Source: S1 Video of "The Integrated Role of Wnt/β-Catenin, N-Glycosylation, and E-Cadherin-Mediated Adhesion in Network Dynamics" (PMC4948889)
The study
The authors build a numerical model linking Wnt/β-catenin signalling, protein N-glycosylation and E-cadherin adhesion in MDCK (dog kidney epithelial) cells. They test it with protein assays and with scratch-wound assays, with or without added Wnt3a and with or without ICG-001, an inhibitor of β-catenin-dependent transcription.

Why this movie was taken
It is the untreated baseline of four scratch-wound movies: control conditioned medium (no added Wnt3a) and no inhibitor (the methods give 0.1% DMSO as the control). MDCK II-G cells carry GFP-conjugated E-cadherin, a cell-cell adhesion protein, shown in grey. A confluent monolayer was scratched with a pipette tip, and the field was placed at the wound edge, with the wound dividing the view. Single panel, spinning-disk confocal, 10X objective; one frame every 30 min for about 15 h. Clock at top left (h:min); scale bar 100 µm.

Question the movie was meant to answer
How do the leading edge and the cells behind it behave over time after a scratch in the baseline condition, in speed, direction and coordination?

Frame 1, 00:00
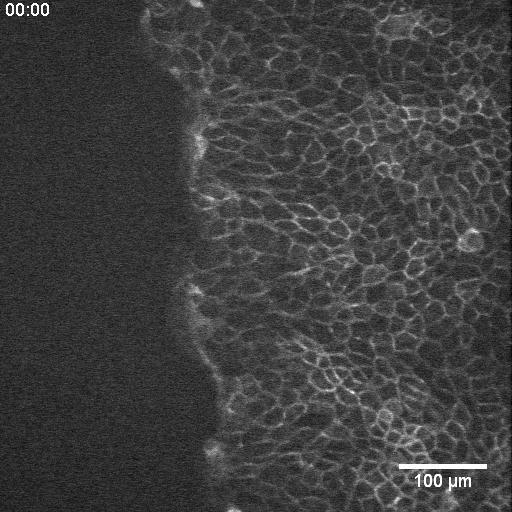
This is a sheet of kidney epithelial cells that has just lost its neighbours on one side. E-cadherin on each MDCK cell binds E-cadherin on the next. Inside the cell, β-catenin and α-catenin couple it to actin, so the junctions both hold the sheet together and carry force across it. β-catenin also serves Wnt-driven transcription, which is why the authors link adhesion to signalling. This untreated wound sets the baseline for how the sheet moves when neither Wnt3a nor ICG-001 is added. In other MDCK wounds, edge cells extend lamellipodia and crawl, while followers move with them through intact junctions.

At the first time point the sheet is still continuous right up to the wound, with E-cadherin-GFP outlining nearly every cell. Far from the wound the cells are compact polygons, many with sharp, strong junctions. Within roughly 100–150 µm of the margin many are larger or drawn out toward the gap, with fainter outlines, so the tissue has probably begun to spread or was stretched by the scratch; a single frame cannot separate these. The margin is uneven, with bright patches that may be folded membrane or damaged cells. No clear leader cell stands out, and E-cadherin would show thin lamellipodia poorly.

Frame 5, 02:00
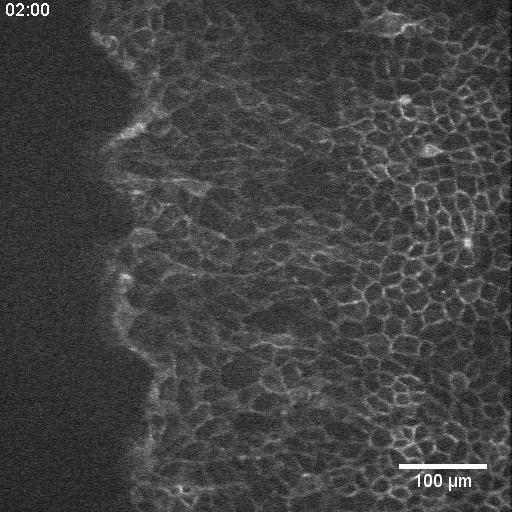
The sheet is now migrating collectively into the gap, led by its edge while the tissue far behind stays nearly still. The margin advances about 80 µm on average in two hours, at a steady pace but unevenly: the upper flank gains about 55–60 µm, the lower flank about 70–95, and two central stretches about 100 each. These become forward-pointing bulges with an indentation about 50 µm deep between them, each perhaps pulled by a leader cell. No edge cells detach, so the junctions are holding.

Recognisable cells about 300 µm back shift by 10 µm or less, so the tissue between must stretch. Cells there flatten and elongate, and this zone now reaches some 250 µm behind the margin, which supports spreading as a cause of the earlier shapes. Their E-cadherin outlines fade while those farther back stay sharp, probably because flatter cells have shallower junctions or locally leave the focal plane; this need not mean lost adhesion.

Far behind, a large round cell shrinks to a bright point by 01:00, with neighbours converging on it like a rosette, suggesting extrusion. A second cell somewhat nearer the front condenses at about the same time.

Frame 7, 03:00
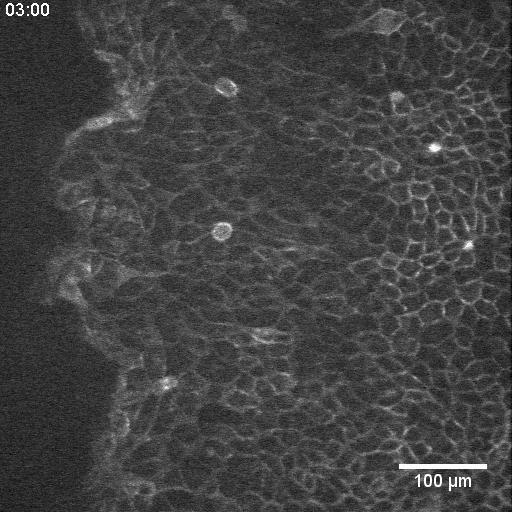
The sheet is advancing unevenly, because one flank almost stops while the two central bulges keep going. The bulge tips move about 45–60 µm in this hour, close to their earlier pace, and the lower flank about 40 µm, but most of the upper flank gains only about 5 µm. The floor of the indentation between the bulges advances about 65 µm, so the indentation grows shallower and neighbouring edge groups move together. The margin stays continuous, probably because E-cadherin junctions pass traction from stronger crawlers to their neighbours. Why the upper flank stalls is not shown.

Motion still fades with depth: a bright, elongated cell roughly 210 µm back moves about 25 µm forward, while tissue about 350 µm back moves only about 4 µm. The zone of wide, faintly outlined cells also reaches deeper into the compact tissue, which fits pulling that spreads cell by cell.

Two round cells, ringed by E-cadherin, appear within the stretched zone after 02:30. They may be rounding for mitosis, though loose cells lying on top could look alike; later division would decide. Far behind, another bright cell condenses to a point by 02:30, again suggesting extrusion or death.

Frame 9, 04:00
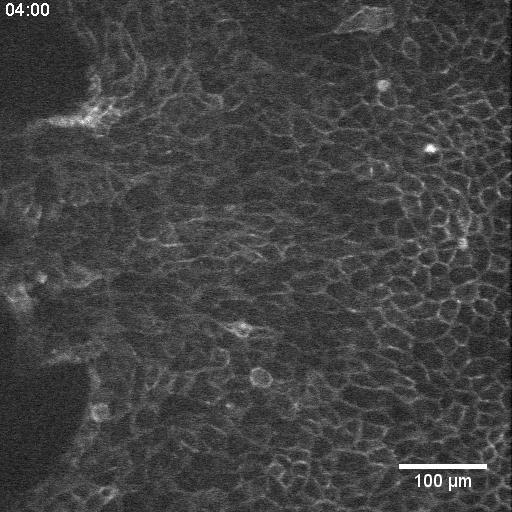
The sheet is now being mobilised in depth. A large bright cell roughly 340 µm behind the margin, in tissue that moved 10 µm or less over the first two hours, moves about 20 µm toward the gap this hour, and the tissue around its depth speeds up from about 4 to 13 µm/h. The bright elongated cell nearer the front keeps its pace of about 25 µm/h, while the condensed bodies farthest back move only about 5 µm. This backward spread fits cells released by their neighbours' advance, probably by tension across junctions; in other epithelial monolayers, velocity waves also travel backward from the front (PMC5990758).

The central bulges have merged into one broad tongue that gains at least 55–60 µm. The lower flank gains about 25–45 µm, but most of the upper flank is still stalled. The tongue's front now reaches the field edge, so later tip speeds will be minimum values. An E-cadherin-rich strand along one side lies nearly parallel to the advance, perhaps crowded or stretched cells.

Both round cells disappear by 03:30, which fits mitotic exit, but no clear daughter pair proves it. Another round cell appears nearby.

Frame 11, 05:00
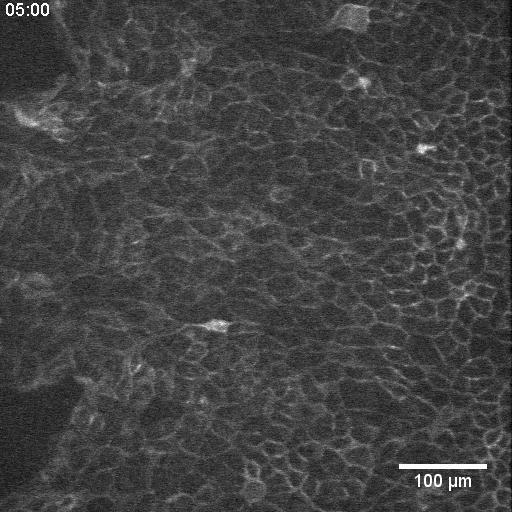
The sheet is now closing the gap sideways as well as forward, and its two flanks have changed roles. The lower flank slows to about 15–20 µm this hour, while the upper flank, stalled for two hours, resumes at about 25 µm. The tongue's lower side spreads roughly 30 µm into the adjoining bay, and the E-cadherin-rich strand moves forward about 60 µm as one piece. Cells at the tongue's sides probably crawl toward whichever space is free.

Followers keep moving: the bright elongated cell advances about 29 µm and the large bright cell farther back about 20 µm, while the two deepest condensed bodies move under 10 µm. Movement therefore still fades with depth, but mid-sheet speed now approaches that of the flanks.

Division gains its first good support. The round cell near the elongated one gives way by 04:30 to two smaller, paler rounded profiles sharing a bright E-cadherin interface, and these flatten by 05:00, as expected of daughters that stay joined and rejoin the sheet. The round cell at the lower margin ends with a short E-cadherin streak inside its outline, possibly also a new junction, but less clear.

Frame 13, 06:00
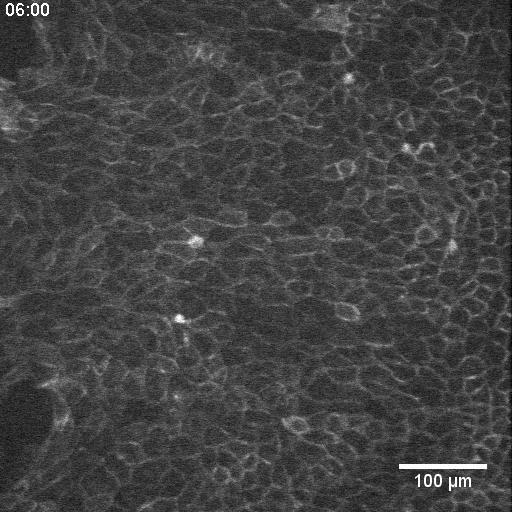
The followers behind the front are now moving as fast as or faster than the open edges, so the sheet is being recruited deeper. A square-outlined cell mid-sheet moves about 26 µm forward and the large bright cell about 24 µm. The compact tissue deepest in view speeds up from about 2 to 10 µm/h, and the deepest condensed body makes about 8–10 µm. Another deep condensed body is drawn out into a strand, its front end moving about 18 µm while its rear end stays put, so it exaggerates the sheet's motion there. The recruitment fits release of tissue row by row, probably through tension across E-cadherin junctions.

The upper open margin gains about 30 µm and the lower about 20 µm. The tongue keeps spreading sideways, narrowing both bays.

The bright elongated cell becomes lobed by 05:30, then a compact point by 06:00, suggesting apoptosis or extrusion. It travels about 42 µm, though its collapse makes it a poorer speed marker. A second bright body appears about 100 µm away by 05:30 and drifts forward with the sheet. The surrounding sheet shows no lasting hole, so neighbours apparently keep it sealed.

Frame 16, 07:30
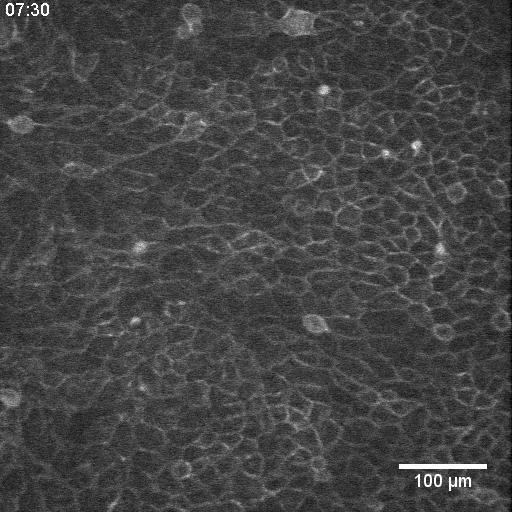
The advancing sheet has now filled the last open wound in view. The lower bay shrinks from both of its sides as well as forward, to about 25–30 µm across by 07:00, and is covered by 07:30; the upper bay is also covered. Edge crawling, perhaps helped by an actin cable, could do this. The closing rim's E-cadherin-rich patches become compact, and a bright round cell remains there. Whether the opposite sheet has been met lies outside the field.

Followers keep moving. The two bright bodies nearest the front travel about 50–65 µm in 90 minutes, the large bright cell about 25 µm/h, and the deepest condensed body still only about 10 µm/h. The gradient therefore persists, with no deeper speed-up yet.

More round, E-cadherin-ringed cells appear, including deep in the compact tissue, which fits mitotic rounding. Among the upper followers, two touching round profiles with a bright E-cadherin interface at 06:30 flatten by 07:00, and a similar pair appears by 07:30, so division probably continues. The deep condensed body already drawn into a strand breaks up: its curved rear part rounds into a separate point by 07:00, as expected of a dead or extruded cell fragmenting.

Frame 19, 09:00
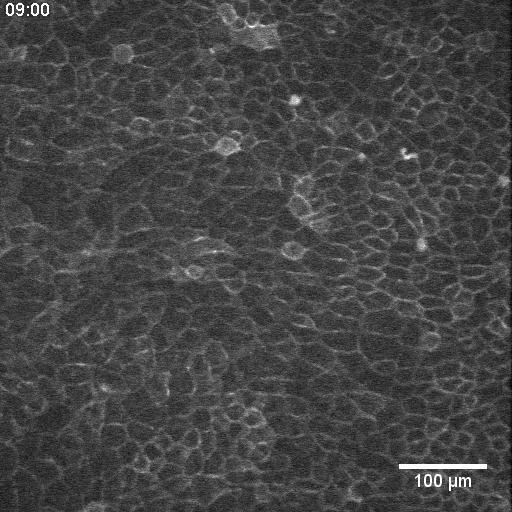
The sheet keeps streaming although no open wound is left in view, so closing the visible gap did not stop migration. Crawling cells ahead are probably still pulling beyond the field, though followers could also crawl themselves: in other MDCK sheets, cells extend lamellipodia beneath the cell in front while junctions persist (PMC8784505). Speed falls smoothly with depth, from about 30 µm/h in the front half to 11 µm/h deepest in view, so the gradient persists. The large bright cell moves about 46 µm in 90 minutes (roughly 31 µm/h, up from 25).

Motion also converges slightly: some upper cells drift about 12–14 µm toward the middle and some lower cells a few micrometres the other way, too opposed for simple stage drift.

Many upper followers now form compact polygons with clearer junctions where elongated cells lay, probably by denser tissue arriving or stretched cells relaxing.

Two round cells deep in the compact tissue at 08:00 each give way to two touching smaller profiles by 08:30, strongly fitting division. Another bright cell rounds by 08:00; by 08:30 its round profile is gone and outlines fan like a rosette from about there, fitting extrusion more than division.

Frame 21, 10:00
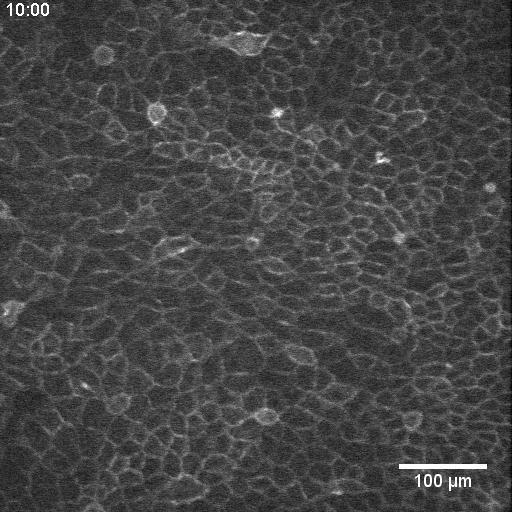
The sheet is still migrating, but the tissue behind is now moving as fast as the tissue ahead, so cells are beginning to pack together. Tissue just behind the middle speeds up from about 18 to 25 µm/h while a mid-sheet band slows from about 29 to 21, and the large bright cell there falls to about 16. Only the deepest strip lags, at about 19. Bodies in the rear half advance about 15–30 µm, and the fastest two gain on one ahead of them that makes about 20. The earlier stretching is locally giving way to compression.

Sideways convergence strengthens, with upper tissue drifting about 7 µm toward the middle and lower tissue about 6 µm the other way. Near where these flows meet, bright, rounded cells line up by 09:30, and a chain of small, narrow cells with crisp E-cadherin junctions lies there by 10:00. Crowding probably produced it, though divisions could contribute. More followers form clear polygons, fitting taller lateral contacts.

Near the front, two touching round profiles with a bright E-cadherin interface appear at 09:30 and flatten by 10:00, fitting daughters. Two other round cells lose their round profile within 30 minutes without a clear pair.

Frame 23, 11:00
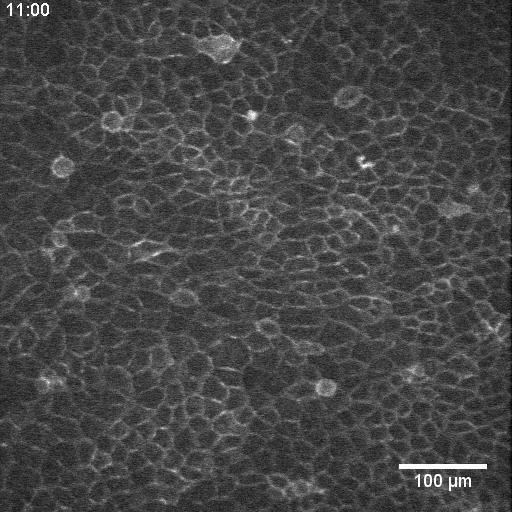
The whole sheet keeps flowing forward, now almost as one block. Tissue moves about 20–25 µm/h at every depth in view, so the front-to-back speed gradient has largely gone, and last hour's local compression has eased because the mid-sheet band is no longer slower than its neighbours. A condensed body in the upper mid-sheet, the streaked elongated cell and the large bright cell each move about 26–29 µm, and two deeper bodies about 19–23. Sideways convergence also weakens to about 3 µm from each side.

The chain of small cells loosens into separate clusters that keep crisp E-cadherin junctions, probably as neighbours shear past each other without letting go. Compact polygons spread through the upper followers, while a central band stays elongated along the flow.

Division continues. In the lower sheet, a rounding cell at 10:00 becomes two profiles joined by a bright E-cadherin interface at 10:30, and these flatten by 11:00. Among the upper followers, a bright round cell becomes two stacked rounded profiles by 10:30, less surely a pair. Other round cells persist or newly appear, so proliferation accompanies migration, though 30-minute sampling leaves most lineages uncertain.

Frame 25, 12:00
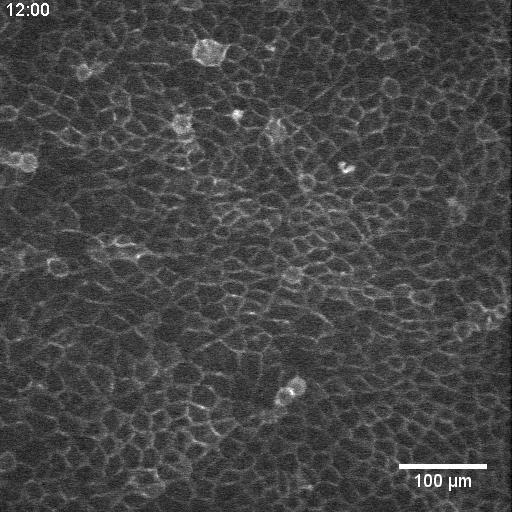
The sheet is slowing, except at its front. Tissue nearest the front keeps about 26 µm/h, but a mid-sheet band drops from about 24 to 17 and the rear from about 22 to 18, so the tissue between front and middle must be stretching again. The condensed body in the upper mid-sheet falls from about 28 to 17 µm/h. The large bright cell moves only about 12–14 µm and loses its forward-pointing taper, which fits local crowding or falling tension; resistance from an opposite sheet is less likely, because the front has not slowed. Sideways drift is small.

Division and loss both continue. By 11:30, two touching round cells with a bright E-cadherin interface appear beside the elongated cell and lose that form by 12:00, as expected if daughters flatten back. A similar pair among the upper followers is less likely to be sisters, because one flattens while the other stays round and bright at 12:00. Two previously single round cells, one near the front and one lower in the sheet, lie in pairs by 12:00; the lower pair is centred about 30 µm from its presumed parent, farther than neighbours drift, so two loose cells meeting remains possible. Deep in the sheet, a bright spread cell condenses by 11:30, suggesting another extrusion.

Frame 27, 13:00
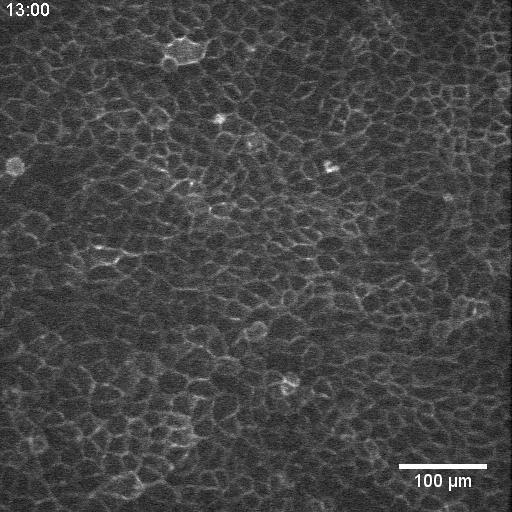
The sheet is still migrating as one, and its middle has picked up speed again. The large bright cell moves about 28 µm and again becomes angular, with sharp E-cadherin corners, so it is probably under tension from its neighbours. Tissue in the front half moves about 22–26 µm/h and in the rear half about 18, so the front once more outruns the rear slightly; the streaked cell makes about 24 µm and the two condensed bodies behind about 17–19. Both the streaked cell and the upper body drift about 5 µm the same sideways way, so convergence has stopped.

Another division is well supported: a round upper follower at 12:00 gives way by 12:30 to two stacked, paler rounded cells sharing a bright E-cadherin interface, and the pair flattens by 13:00. Daughters probably form a new junction at once, sealing the moving sheet. The lower pair stays bright and barely advances while neighbours move about 25 µm, so it may be loosely attached. The pair near the front is less convincing too: only one round cell remains.

Deep upper cells show crisper, compact polygons, fitting taller lateral contacts, though focus could contribute.

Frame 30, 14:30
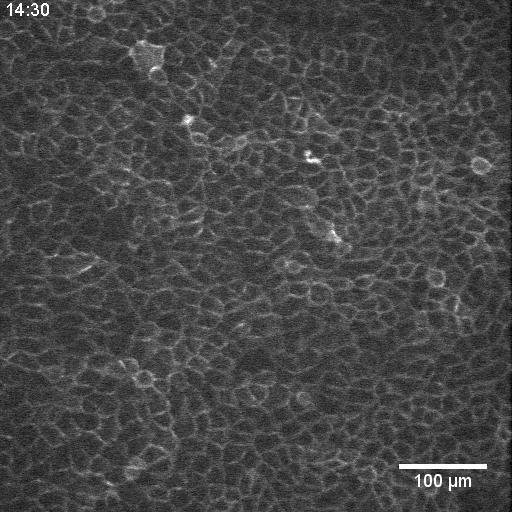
The sheet is still migrating as one, with tissue nearer the front still outrunning the tissue behind: the front half moves about 25 µm/h and the rear half about 20. The large bright cell, streaked cell and upper condensed body advance at about 20–27 µm/h, but the condensed body farther back makes only about 15, less than the tissue around it, so it may lag as loosely held debris. The two condensed bodies separate by about 14 µm along the flow; the slower rear supports some stretching. Sideways motion differs from place to place (the rear body drifts about 11 µm one way, the streaked cell about 8 µm the other), without any strong sheet-wide drift.

Division still appears to add cells. The lower pair dims and flattens into two adjoining cells that now travel with the sheet at about 23 µm/h, so my "loosely attached" reading looks wrong. An upper rear pair with a bright E-cadherin interface at 14:00 loses that form by 14:30. A new E-cadherin-rich cell behind the middle changes from a curve to a streak, perhaps extrusion or rearrangement.

Small polygons now fill more of the lower sheet, fitting arrival of denser tissue plus division. Covering the visible gap has therefore not restored a stationary epithelium.

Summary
E-cadherin junctions link MDCK cells to one another and, through catenins, to actin, so crawling edge cells can pull on those behind. After the scratch, the sheet spread as one continuous tissue. The edge advanced about 40 µm/h on average over two hours (about 27–52 along its length). Two central bulges then kept about 45–60 µm/h while the flanks slowed, the upper one almost stopping from 02:00 to 04:00, and they merged into a tongue that reached the field edge by 04:00. Followers flattened and elongated, their E-cadherin outlines faded, and movement spread backward: the deepest tissue in view went from about 0 to 10 µm/h by 06:00 and about 20 by 10:00. No open wound remained in view by 07:30. The sheet kept flowing until the last frame, with brief convergence and local compression around 09:00–10:00, while compact polygons replaced many stretched cells. Joined round pairs from 04:30 onward indicate that division added cells, and condensed bodies suggest some died or were extruded. Tension transfer through junctions is the likeliest link, but force was not measured.

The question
Partly answered. Direction and coordination are clear: the edge stayed continuous while advancing unevenly into the gap, and followers moved the same way, recruited progressively from front to back. Edge speed after the first two hours varied from almost zero to about 45 µm/h on open flanks and 45–60 µm/h at the bulge tips; once the tongue left the field at 04:00, its tip could no longer be measured. Follower speed fell steeply with depth at first (about 39 to 0 µm/h), still from about 30 to 11 at 07:30–09:00, then became nearly uniform at about 20–27 µm/h by 09:00–11:00, with only a slight front-to-rear difference at the end. One field gives no variability, does not show whether the opposite sheet was met, and cannot by itself reveal effects of Wnt3a or ICG-001.

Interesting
1. E-cadherin outlines lost about a quarter to a third of their contrast in stretched followers, first near the front (lowest about 02:30) and later deeper (about 06:30), then recovered in much of the middle sheet by 09:00–12:00. Junctions may shorten and regrow with cell height, or E-cadherin may be redistributed. The backward-moving fade, with sharp junctions still behind it, argues against simple whole-field defocus, but local height and focus are not separated. Confocal stacks with a membrane marker, plus FRAP, would do this.

2. Round cells turned into E-cadherin-bridged pairs within the moving sheet, clearly at 04:30, 08:30, 10:30 and 12:30. In other epithelia, stretch promotes division (PMC12571905), which would help refill thinned tissue here. I am fairly confident that some divided, but not that stretch triggered it, since two divisions at 08:00–08:30 lay in compact tissue. Histone imaging every few minutes, with a cell-cycle reporter and a division block, would test this.

3. Several bright cells condensed to points without leaving lasting holes, and some remnants travelled with the sheet for hours, one breaking into two. Neighbours may seal the tissue beneath extruded cells. Confidence is moderate for death or extrusion, low for its cause. A caspase reporter, side views and caspase inhibition would help.

